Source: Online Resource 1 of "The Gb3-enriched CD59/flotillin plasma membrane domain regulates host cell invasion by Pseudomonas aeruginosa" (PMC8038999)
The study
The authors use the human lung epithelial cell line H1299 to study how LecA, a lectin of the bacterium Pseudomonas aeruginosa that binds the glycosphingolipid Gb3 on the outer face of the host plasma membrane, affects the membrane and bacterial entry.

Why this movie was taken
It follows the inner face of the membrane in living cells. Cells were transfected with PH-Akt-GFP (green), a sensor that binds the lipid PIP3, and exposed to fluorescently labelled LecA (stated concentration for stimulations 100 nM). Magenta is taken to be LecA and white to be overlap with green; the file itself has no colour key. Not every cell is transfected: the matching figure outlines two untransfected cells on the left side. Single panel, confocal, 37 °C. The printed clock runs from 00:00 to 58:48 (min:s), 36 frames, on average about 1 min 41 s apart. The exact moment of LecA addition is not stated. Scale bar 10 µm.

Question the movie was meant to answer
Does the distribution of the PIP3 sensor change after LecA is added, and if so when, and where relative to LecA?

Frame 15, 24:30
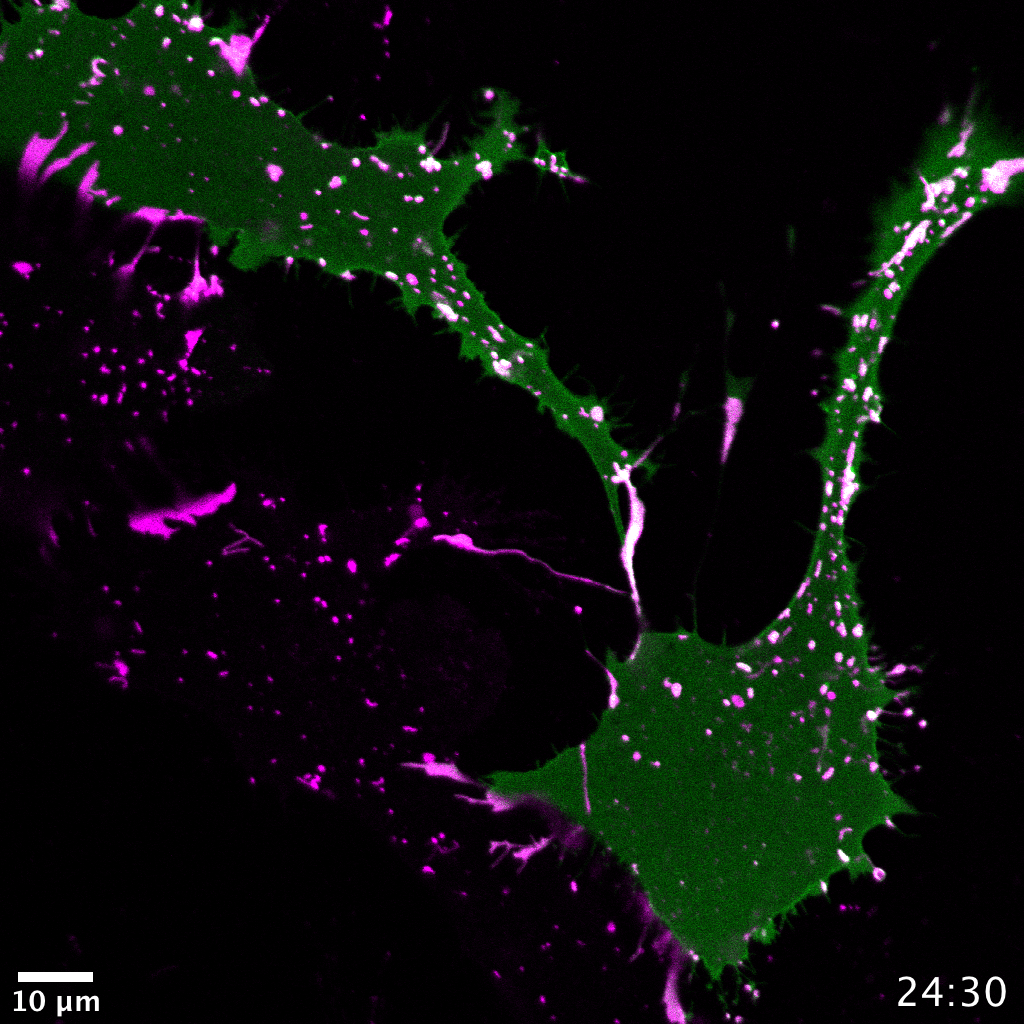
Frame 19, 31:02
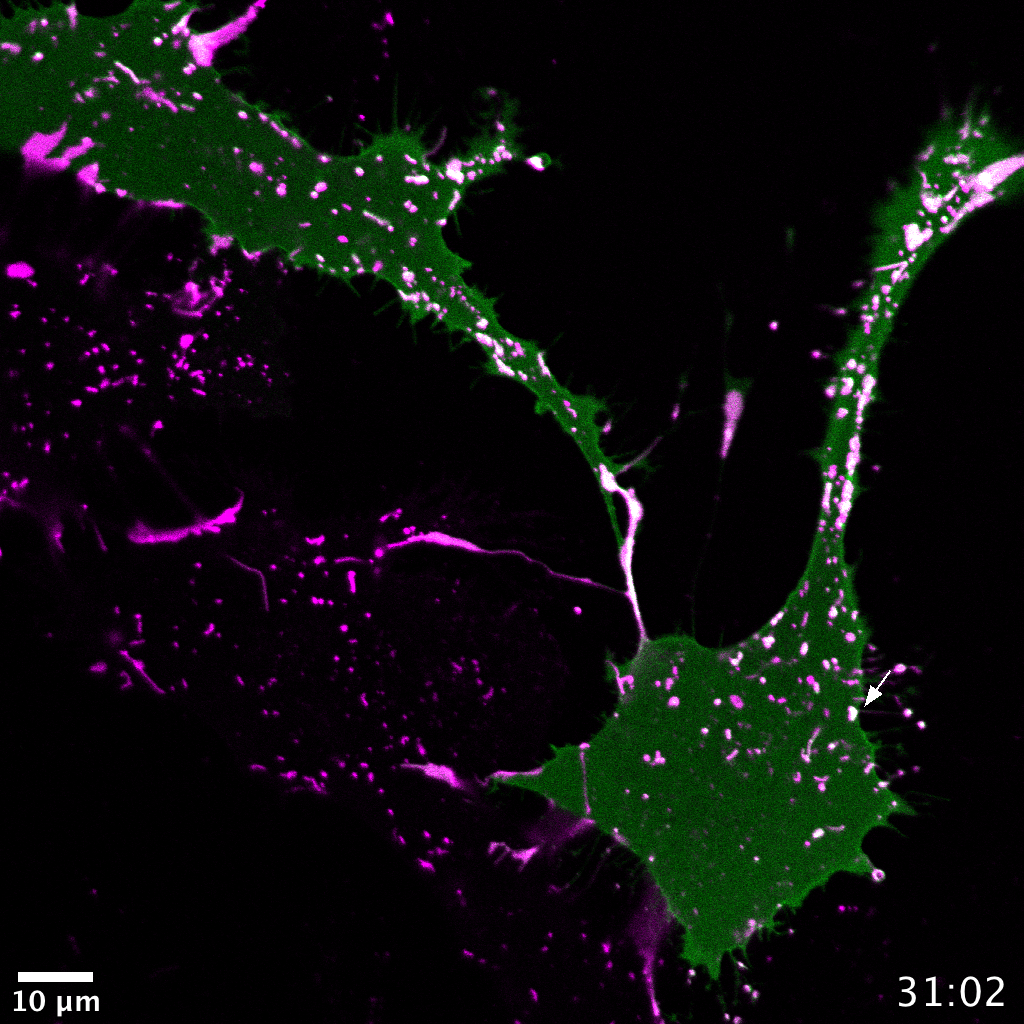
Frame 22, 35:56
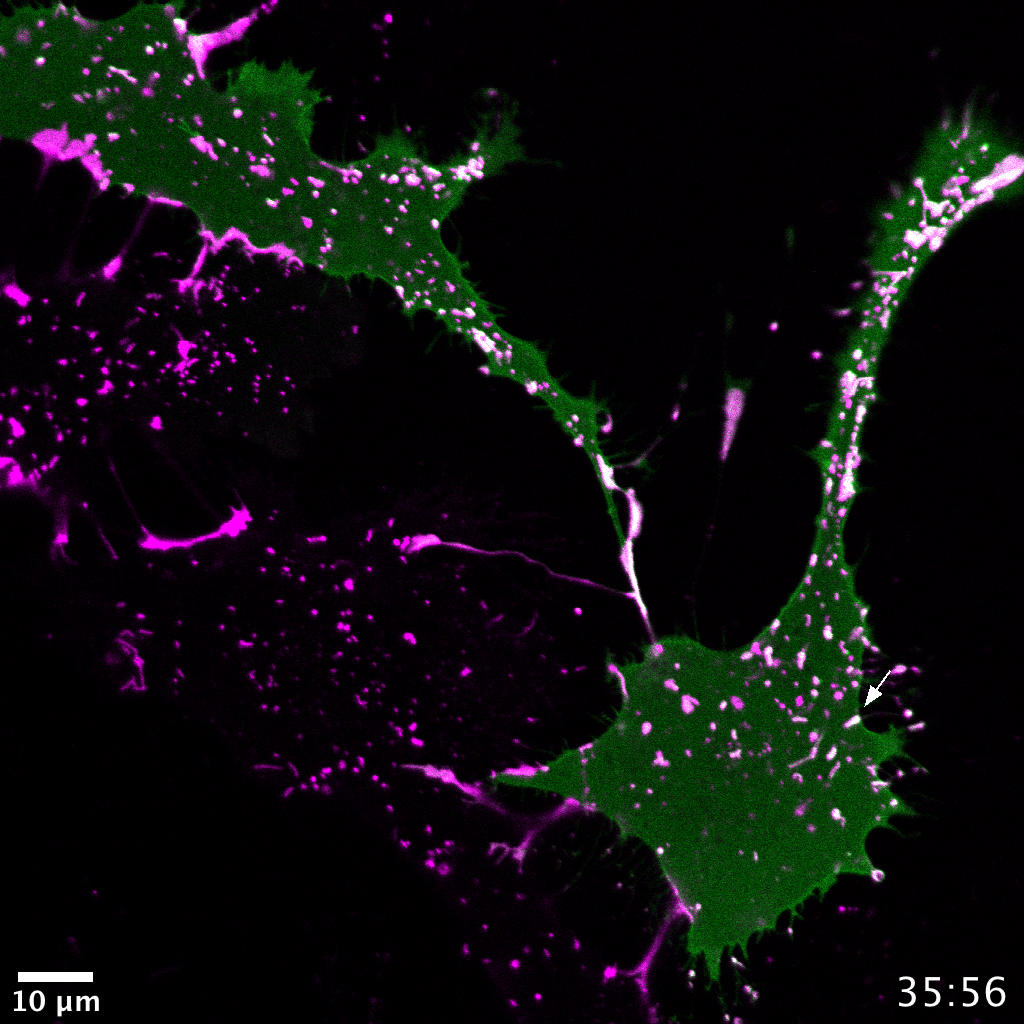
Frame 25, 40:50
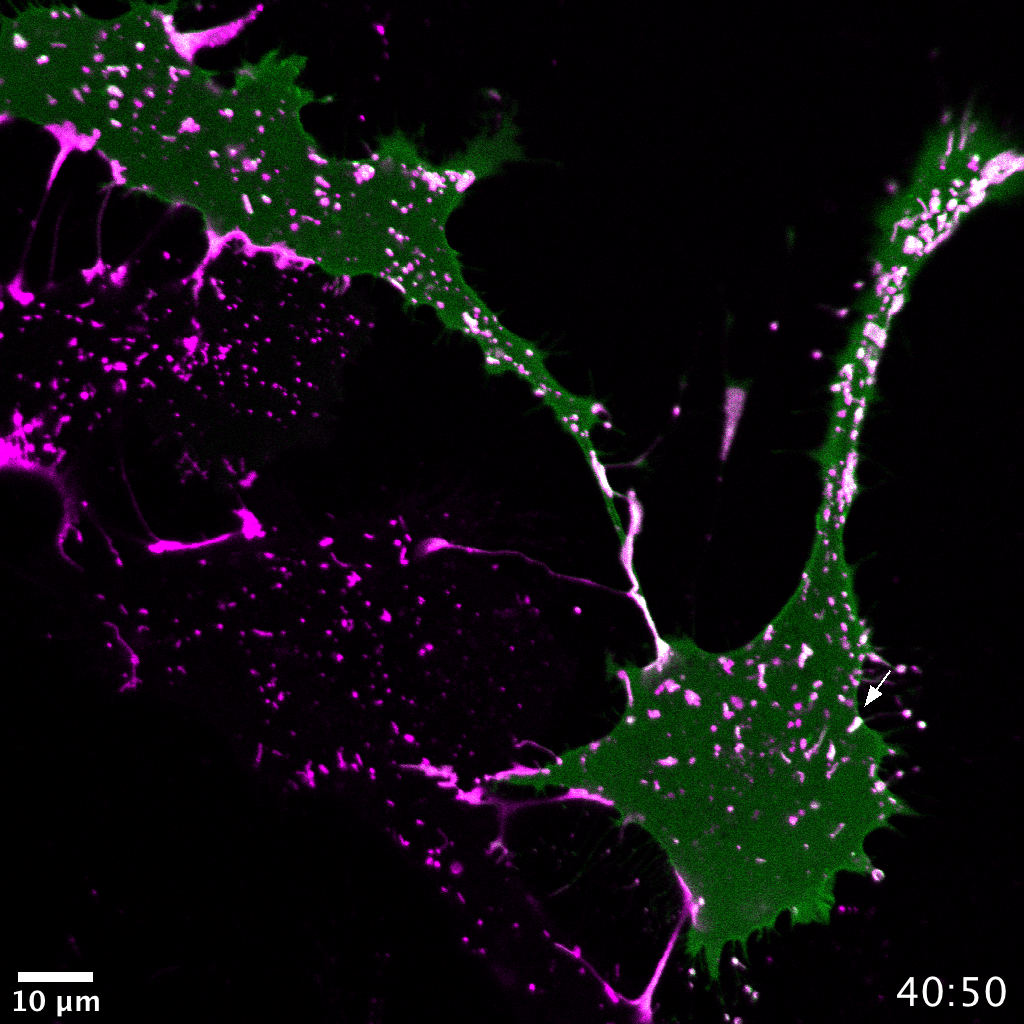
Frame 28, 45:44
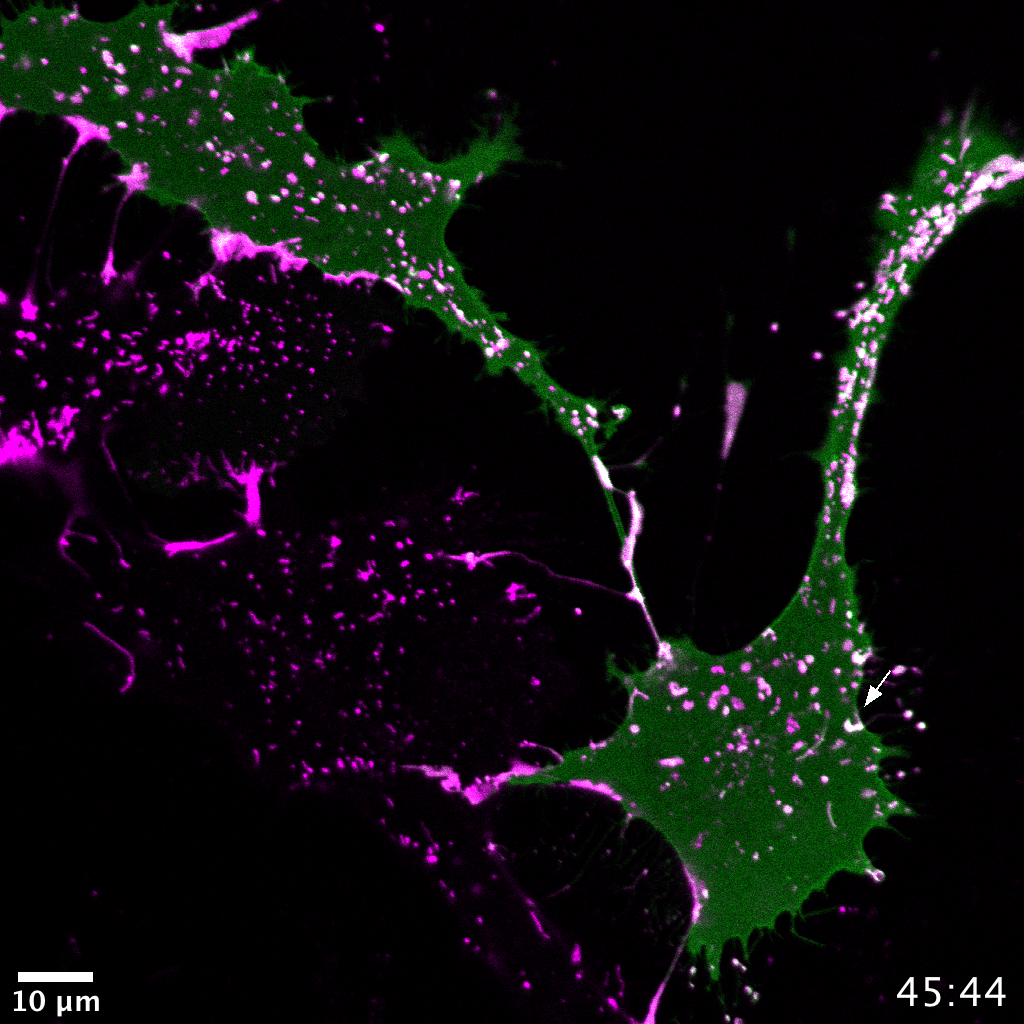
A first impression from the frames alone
New protrusions come out almost free of LecA while older membrane is crowded with clusters. The upper cell's lobe near 35:56, the lower cell's ruffle at 40:50 and the neighbour's dim rim all carry little LecA, although clusters are dense just behind. If LecA remains in the medium, new surface should bind it unless Gb3 is used up, immobilised in clusters, swept rearward, or absent from newly delivered membrane. This would make LecA a marker of older membrane, much like the capping of cross-linked surface molecules, and would spatially split two PIP3 pools: ordinary front PIP3 and LecA-linked PIP3. The LecA-poor fronts are seen; the mechanism is inferred.

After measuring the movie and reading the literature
New cell edges bind LecA before clusters form
In one spreading cell, and in some but not all small protrusions of its neighbours, freshly extended surface already carries a faint even layer of the bacterial lectin LecA but few bright clusters, which in that one cell reached a steady density over roughly five to twelve minutes.

What cannot be settled comes first. No second LecA colour, washout or other movie exists, so why new membrane lacks clusters is untested. A test of whether clusters arise in place was inconclusive: only 84 of 231 spot observations on new surface had no spot within 1.2 um a frame earlier.

The first reader saw protrusions almost free of LecA and proposed that LecA marks old membrane, because Gb3 is used up, swept back or missing.

The claim that these fronts lack LecA is wrong. All three named protrusions are evenly filled with dim LecA at higher gain, about 6-7 grey levels against 2 in empty areas. It is not green leaking into red: before LecA, the brightest green pixels have background red. The first reader's own refutation, that higher gain labels the protrusions, is met. The film is not always full strength: in 14 of 14 protrusion events of transfected cells it is above background but below local older membrane, median about 0.6 of it. The neighbour's lamella shows no such deficit.

The scarcity of clusters is partly real. It is plain in one cell, the upper neighbour, whose new surface had no clusters in 136 um2 at frame 20 against 14 per 100 um2 on older surface. The upper lobe was empty at frame 22, which random placement gives 4% of the time. The lower ruffle is not evidence. In a census, 7 of 14 protrusions were empty, 3.3 expected, but 6 of 14 already had clusters, and advancing edges overall carry as much cluster signal as static ones. It is no rule.

In the neighbour, density rises from 4-5 per 100 um2 at exposure to about 12 after five frames and 14 after seven, then levels off, with smaller spots near the edge. Clusters there mostly stay put, so capping-like sweeping is not the main process at this resolution, though fast rim flow could be missed. Age, edge distance and clock time are confounded in this one lamella.

I infer, at about 60%, that LecA binds fresh membrane at once and clusters with a delay of minutes, in line with known clustering of Gb3 lectins. A partial Gb3 deficit is the leading rival. A split into two PIP3 pools is not supported, since these fronts carry LecA. The source's Fig. 5 shows the spot-free lobes without comment. LecB on lamellipodia is the nearest paper opened; only the delay is new. Fast imaging of one lamella with a late second LecA colour would decide.

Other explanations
1. Less Gb3 on new membrane (the first reader's idea, weakened). For: film below older membrane in 14 of 14 census events, median about 0.6 after background; two membrane faces in a thin front would make the true deficit larger. Against: never absent; no deficit in the neighbour (6.5 at age 0, 5.0 at age 13); clusters do form there later. Total absence below 3%; a partial deficit as the main cause about 15%.
2. Rearward sweeping, as in capping. For: mean inward drift 0.12 um per frame (about 0.07 um/min) at 3-10 um. Against: -0.02 at 0-3 um; stationary pair excess of 130 per 100 um2 below 0.15 um against about 12 at 2-3 um, still 113 three frames later. A 98 s interval hides fast flow in the rim, and static contact spots may feed the excess. About 10%.
3. Clusters arriving from behind by lateral movement, or endosomes that need time and thick cytoplasm. For: 147 of 231 new-surface spot observations had a spot within 1.2 um a frame earlier, which includes spots that simply stayed; the source ties vanishing clusters to internalisation. Against: spots within 2-4 um of a thin edge. About 10%.
4. Out of focus in the LecA channel, or bleed-through. Against: checks. Below 3%.
5. Chance emptiness of small areas. Adequate for the lower ruffle and for each single census event; poor for the neighbour.

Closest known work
Nearest opened: PMC7064779 (opened, passages): LecB, another P. aeruginosa lectin, binds strongly to lamellipodia of migrating MDCK cells and freezes them; also lectin on cell fronts, but via integrins, with no delay between binding and clustering in the passages read.
PMC8038999 (source; passages, Figs 5 and 6): same movie, cluster onset in minutes; nothing found on new surface.
PMC7297801 (opened, passages): LecA and StxB segregate and cluster on Gb3 model membranes; no protrusions.
PMC2705791 (opened, passages): StxB clusters on Gb3 planar membranes; other lectin, no cells.
PMC4048462 (opened, passages; model): capping and retrograde flow for LDL receptors; the first reader's idea.
PMC5299216 (opened, passages): beads carried rearward on lamellipodia; shows that such transport is possible.
PMC3770602, PMC8209009 (abstract openings only, not opened): front label in amoebae not swept rearward; ligand enlarges GM1 domains.
Left as new: only the delay between faint labelling and normal cluster density on fresh surface, in one lamella.

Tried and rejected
Per-frame new area in transfected cells: patches too small, replaced by fixed windows and an event census. General depletion at advancing edges: not found. Nearest-neighbour flow: chance links likely at 1.2 um, so an all-pairs test was added. Lower ruffle as evidence: rejected by placement. In-place nucleation: tested, not settled. Local neighbour background (3.8-5.8) includes another cell, so the clean gap value is used. My earlier wording that new surface carries as much LecA film as old is withdrawn for transfected cells.

